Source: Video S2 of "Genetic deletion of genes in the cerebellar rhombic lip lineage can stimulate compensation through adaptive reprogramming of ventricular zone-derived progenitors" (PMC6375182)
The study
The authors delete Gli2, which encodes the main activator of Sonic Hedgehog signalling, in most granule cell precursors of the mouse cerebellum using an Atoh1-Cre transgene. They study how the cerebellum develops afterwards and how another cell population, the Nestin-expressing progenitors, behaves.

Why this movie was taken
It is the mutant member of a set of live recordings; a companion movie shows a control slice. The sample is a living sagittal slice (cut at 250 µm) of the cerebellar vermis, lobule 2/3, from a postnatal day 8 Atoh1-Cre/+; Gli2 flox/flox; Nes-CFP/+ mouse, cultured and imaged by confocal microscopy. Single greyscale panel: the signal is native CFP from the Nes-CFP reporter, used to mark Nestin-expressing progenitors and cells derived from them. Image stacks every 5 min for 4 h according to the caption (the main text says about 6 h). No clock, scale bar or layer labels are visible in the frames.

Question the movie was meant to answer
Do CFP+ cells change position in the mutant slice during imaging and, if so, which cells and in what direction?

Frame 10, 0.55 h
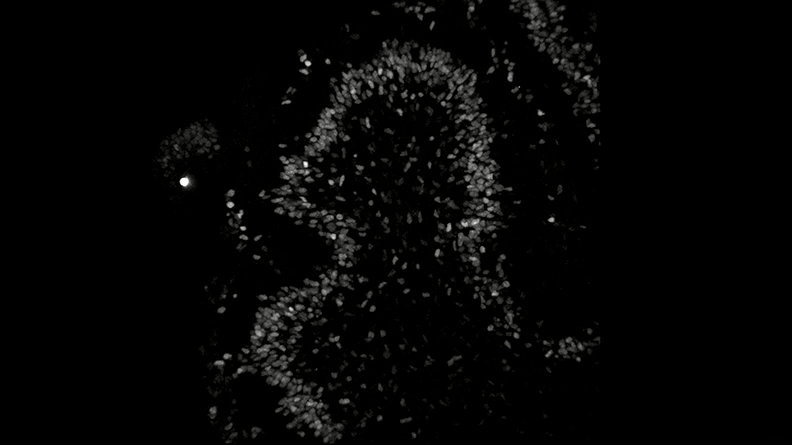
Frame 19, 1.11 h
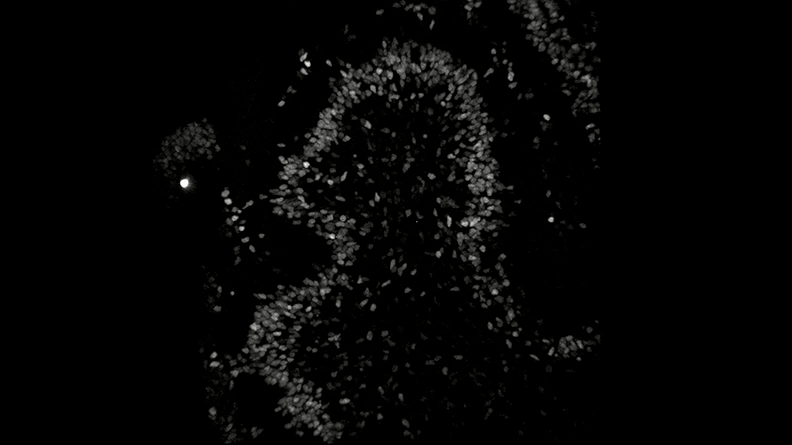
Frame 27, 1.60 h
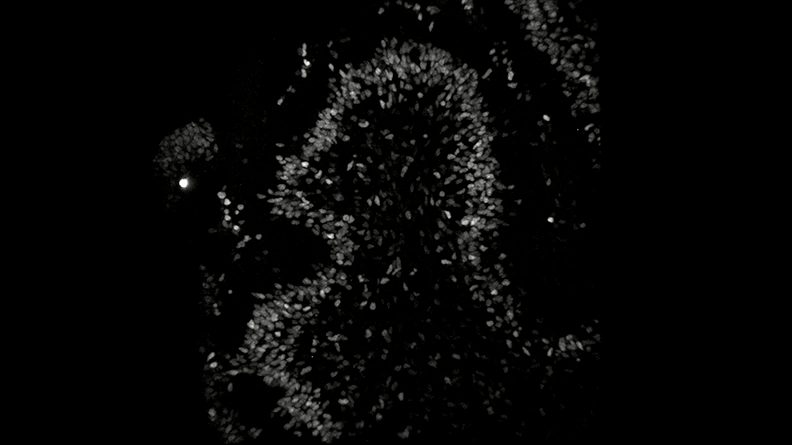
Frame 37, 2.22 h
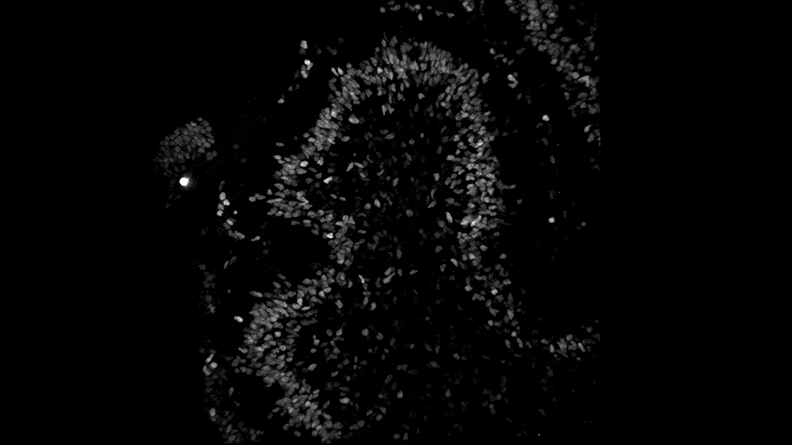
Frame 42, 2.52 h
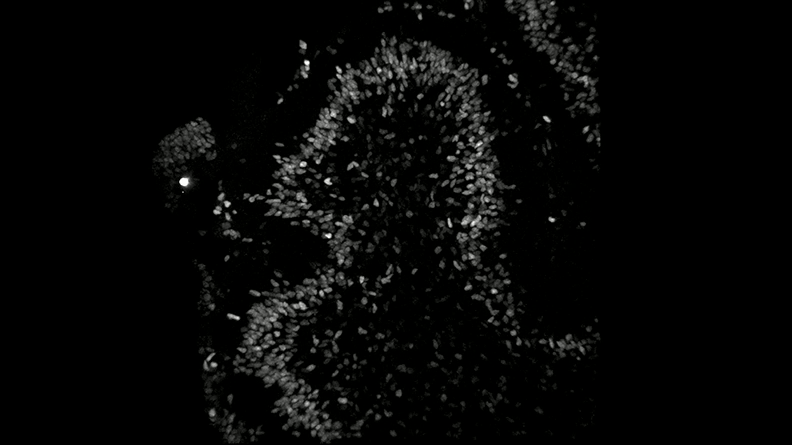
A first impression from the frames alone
A CFP+ cell reaches the surface string and then most likely travels back to the band. Seen: a cell leaves the band edge from about 0.86 h and touches the string by about 1.2-1.3 h. At about 1.60 h it separates from its neighbour there. From 1.72 h a cell of similar brightness lies nearer the band, and it touches the outermost band cell by 2.22 h. Established: after injury, Nestin-expressing progenitors can move outward to help refill the external granule layer, a process usually described as one-way recruitment. Inference: arrival may be a reversible sampling step, with cells staying only if they find a permissive niche. Alternatively, an outward interneuron and an inward granule neuron could have swapped places at the string.

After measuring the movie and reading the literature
One progenitor visits the brain surface, then retreats
In a mutant mouse cerebellum slice, one fluorescent cell most likely ran out to the surface layer that such cells are thought to refill, stayed about 20 minutes, and then ran most of the way back.

What could not be tested comes first: there are no z-stacks, no marker tells the cell's type, and neither other movie offers a comparable isolated cell. The claim rests on one cell in one slice, 1 return out of 2 visits that could be followed.

When granule cell precursors are lost at the surface of the young cerebellum, Nestin-expressing progenitors are thought to move outward and refill the external granule layer. Here one CFP+ cell comes into view at the band at frame 4, pauses beside the outermost band cell until frame 16, extends a process and crosses to the surface string by frames 20-22. It lies still against a small bright body until frame 26, separates at frame 27, is 8.8 um further in at frame 29, and rounds up about 10 um short of its starting place. It touches the band-edge group from frame 37. Peak steps are 128 um/h outward and 105 um/h inward. Drift and repeated frames do not explain it.

The first reader's alternative, a swap of two cells, is possible but weaker. Signal matches on both legs, the small body is unchanged, and nothing else the size of the visitor remains at the contact site. Against this, a grey cell does appear from depth nearby at frame 18, and the visitor overlaps the small body for several frames. I give one identity 0.83.

A second cell took the same route and was not seen to return by the end, though it became hard to follow among string cells. A third had just arrived at the last picture.

Figure 6f draws a single outward arrow on this route. Its start fits this cell at frame 4. Its tip fits this cell at frame 27, but nearly as well the third cell at the last frame, so what was plotted is undecided. The retreat is not drawn. The authors do argue, from streams and other cells, that some progenitors enter the surface layer and go back, so the idea is theirs; the single-cell example is what remains.

Reversal is known in related cells: interneuron precursors lingering under the surface layer and Plexin-B2 mutant granule neurons. 'Reversible sampling of a niche' is therefore untested. In the control no such trip was seen on three faces, but its gap cells are few and faint, so absence there is weak evidence. The original z-stacks and staining for Pax2, Atoh1 and Pax6 would decide.

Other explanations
1. Swap at the string: the outward cell stayed or left the focal volume and another came in. About 0.14. For: no z data; depth entry at f18. Against: nothing visitor-sized is left in the contact box, the small body and grey neighbour are tracked separately; it needs a disappearance and a matched appearance within about one interval.
2. Drift or slice deformation. About 0.01.
3. Division at the string. About 0.02. The small body predates the visit and is unchanged.
Given one cell, its type, by judgement and with no marker: interneuron precursor, which normally climbs, lingers under the EGL and may reverse, about 0.4; recruited NEP or NEP-derived granule-like cell that fails to stay, about 0.45; other, about 0.15.

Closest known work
Nearest: PMC6375182 (source, opened). Same cells and slice; infers entry then return at population level. New here: one cell apparently making both legs within about an hour and a half.
PMC5483635 (opened, passages): review; normal basket/stellate precursors reach the top of the molecular layer, stay near the EGL more than 16 h with occasional reversals, then go inward; inward granule cells round up and pause 30-220 min at the PCL. Same: reversal, rounding. Differs: about 20 min contact, then radial retreat.
PMC8211449 (opened, passages): Plexin-B2 mutant granule neurons in explants reverse one or more times. Same: reversal. Differs: gene, cell, preparation.
PMC8654303 (opened, passages): after irradiation, Ascl1-lineage cells migrate from Bergmann glia layer to EGL, not in non-irradiated slices; no return in the passages read.
PMC12342822 (opened): no match for the words searched.
The earlier Nes-CFP irradiation paper (source ref. 25) was not found and not read.

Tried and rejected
Automated tracking gave 49, 7 and 70 apparent out-and-back tracks in S2, S1 and S3; rejected because packed nuclei swap identities and the control also scores. Drift and repeated frames rejected as causes. My first reading of the Fig. 6f arrow as this cell's outward leg alone was withdrawn as unproven, because the third outward cell ends 2.4 px from the arrow tip at f66. The idea that this third cell is the returned cell going out again is not favoured: edge-group signal rose from 5614 (f50) to 7426-8622 (f56-60) before it left, and was 4690-5332 afterwards, as if a further cell had joined and departed. It is not excluded. Other faces of the main movie showed no second clear round trip by eye at every second picture; the bright lower-left cell went out and did not return.

